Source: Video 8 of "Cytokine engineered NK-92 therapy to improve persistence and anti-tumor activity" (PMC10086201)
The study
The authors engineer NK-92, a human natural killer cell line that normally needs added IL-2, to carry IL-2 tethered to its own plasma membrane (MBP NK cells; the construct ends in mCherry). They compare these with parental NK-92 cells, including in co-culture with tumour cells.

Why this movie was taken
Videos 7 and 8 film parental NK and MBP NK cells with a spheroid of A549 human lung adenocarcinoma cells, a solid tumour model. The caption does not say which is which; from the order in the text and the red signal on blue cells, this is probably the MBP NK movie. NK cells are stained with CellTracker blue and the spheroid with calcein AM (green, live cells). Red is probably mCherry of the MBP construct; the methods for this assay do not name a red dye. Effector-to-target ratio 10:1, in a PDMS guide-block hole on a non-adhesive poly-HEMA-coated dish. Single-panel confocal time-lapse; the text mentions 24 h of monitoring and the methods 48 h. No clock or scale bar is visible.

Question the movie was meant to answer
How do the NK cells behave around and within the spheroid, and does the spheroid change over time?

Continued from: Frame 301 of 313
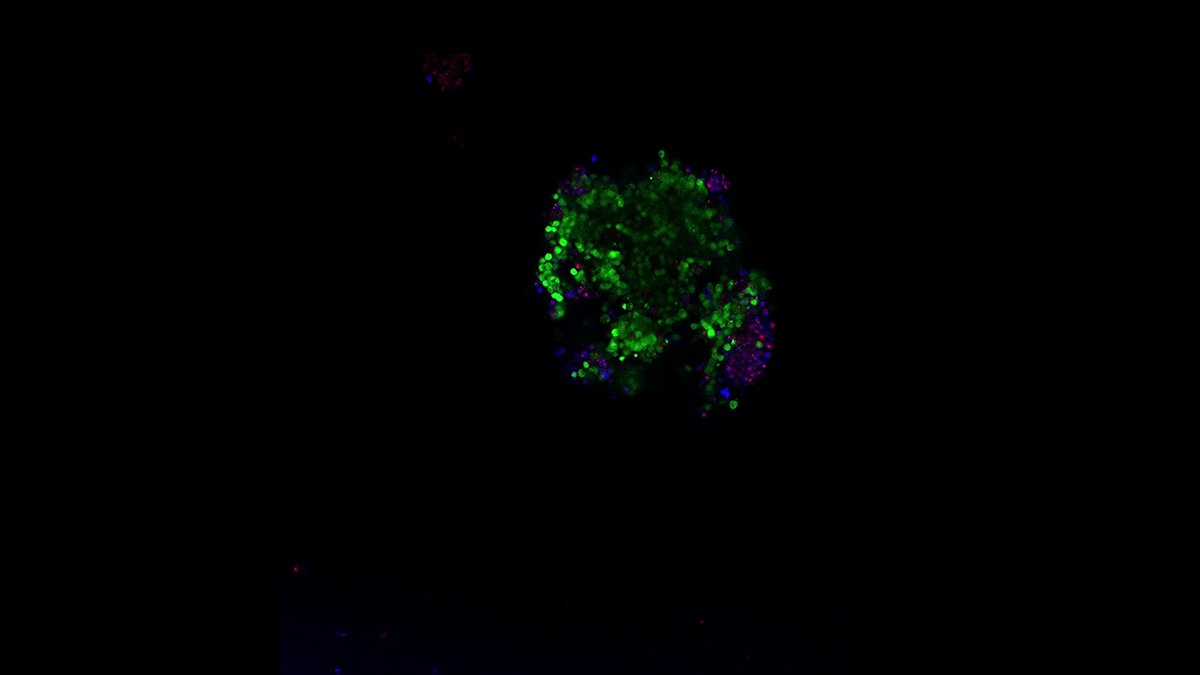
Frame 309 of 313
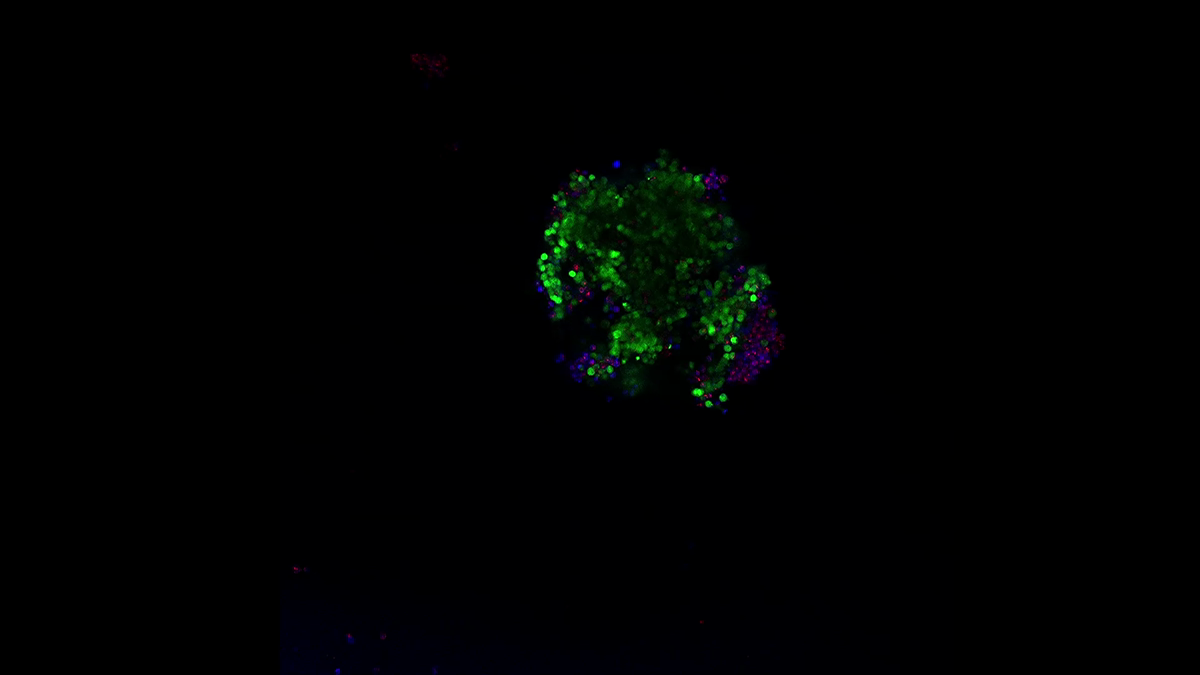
The A549 strip at the lower right is still alive at its tip. It first swings inward as a thin chain, then its end refills with several calcein-bright cells mixed with NK markers, and the cell that had looked separate now sits close to this group. The abrupt loss of the bright tip in the last note was therefore probably rotation or focus, with little support for killing. The NK mass beside it slides slightly outward and slants along the strip while staying attached, so traction through that contact could be what turns the strip.

At the lower left, the NK remnant spreads sideways towards the central lower lobe and still holds two or three bright A549 cells. The upper-left NK clump becomes less distinct as A549 cells show in its place, so its hold there is uncertain.

Close to the end of the movie, NK cells have stayed mostly at the rim, opening and rearranging the lower tumour, while the dim centre remains cohesive. Tumour loosening is supported; cell-by-cell killing is not resolved.

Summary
NK-92 cells adhere to one another and to A549 cells, and this combination drove most of the behaviour here. The file shows 73 separate images, each held for four or five frames. The paired movie has 72 and a clock giving 20 min per image, so this one probably spans 24 h. In frames 1–27 (0–2 h), scattered NK cells gathered into clumps, some anchored at the tumour's lower-left shoulder and lower-right flank. Passing groups were captured by frame 44 (3 h 20), while others drifted away, so directed attraction was not evident. Anchored clumps repeatedly spread, balled up and regripped, probably through motility and contraction.

From about frame 57 (4 h 20), A549 tissue beside them loosened. By frame 103 (8 h) the lower-left lobe was broken up, and by frame 176 (13 h 40) a cavity had opened with NK cells along its edges. By frame 223 (17 h 20) the lower-left NK mass had shrunk to a remnant, leaving the cavity open. Islets and strips separated, bent and sometimes rejoined through frame 309 (24 h). The upper and central tumour dimmed but kept its cell arrangement.

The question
Partly answered. NK cells collect at the rim within hours. They hold the lower-right flank to the end but mostly lose the lower left, and they mix locally with loosened A549 cells (frames 112, 176, 309). Deep infiltration is not established, because one plane cannot separate entry from overlap. The spheroid does change: its outline widens and becomes ragged, with the filled share of its convex outline falling from about 0.9 to 0.7. In the paired movie, probably parental cells because they lack the puncta, very few NK cells touch the spheroid, and that share stays near 0.9. Cells there keep their neighbours throughout, whereas here rearrangement is strongest beside NK clumps. NK contact is therefore the likely cause of the loosening. A benefit of tethered IL-2 cannot be judged from one spheroid each with such unequal contact. Killing remains unproven: several apparent losses reversed, and the best candidate is two of four bright A549 cells lost inside an NK lobe by frame 103.

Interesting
First, calcein-bright A549 cells occur inside NK clusters (frames 103, 309). They may resist killing, synapses may be inefficient, or they may be recent arrivals. Their presence is fairly certain; individual identity is not. Track nuclear-labelled A549 cells in 3D with a caspase reporter and a membrane-rupture dye.

Second, tumour strips bend, straighten and rejoin as attached NK clumps move (frames 70–95, 262). NK cells may loosen tumours mechanically as well as by cytotoxicity. I am moderately confident of the coupling, less of its direction. Compare perforin-deficient NK cells, myosin or integrin inhibition, and NK-free spheroids.

Third, CellTracker in the lower-right NK mass falls by about half within the first hour (frames 1–14) and then levels off to frame 27, while probable mCherry stays constant. Division is too slow to explain this, and steady bleaching should have continued; early dye loss or loose bright cells leaving the plane as clumps thicken could. The puncta might be internalised IL-2 complexes, but that is a guess. Image NK cells alone at different exposures, with endosome markers and surface IL-2 staining.

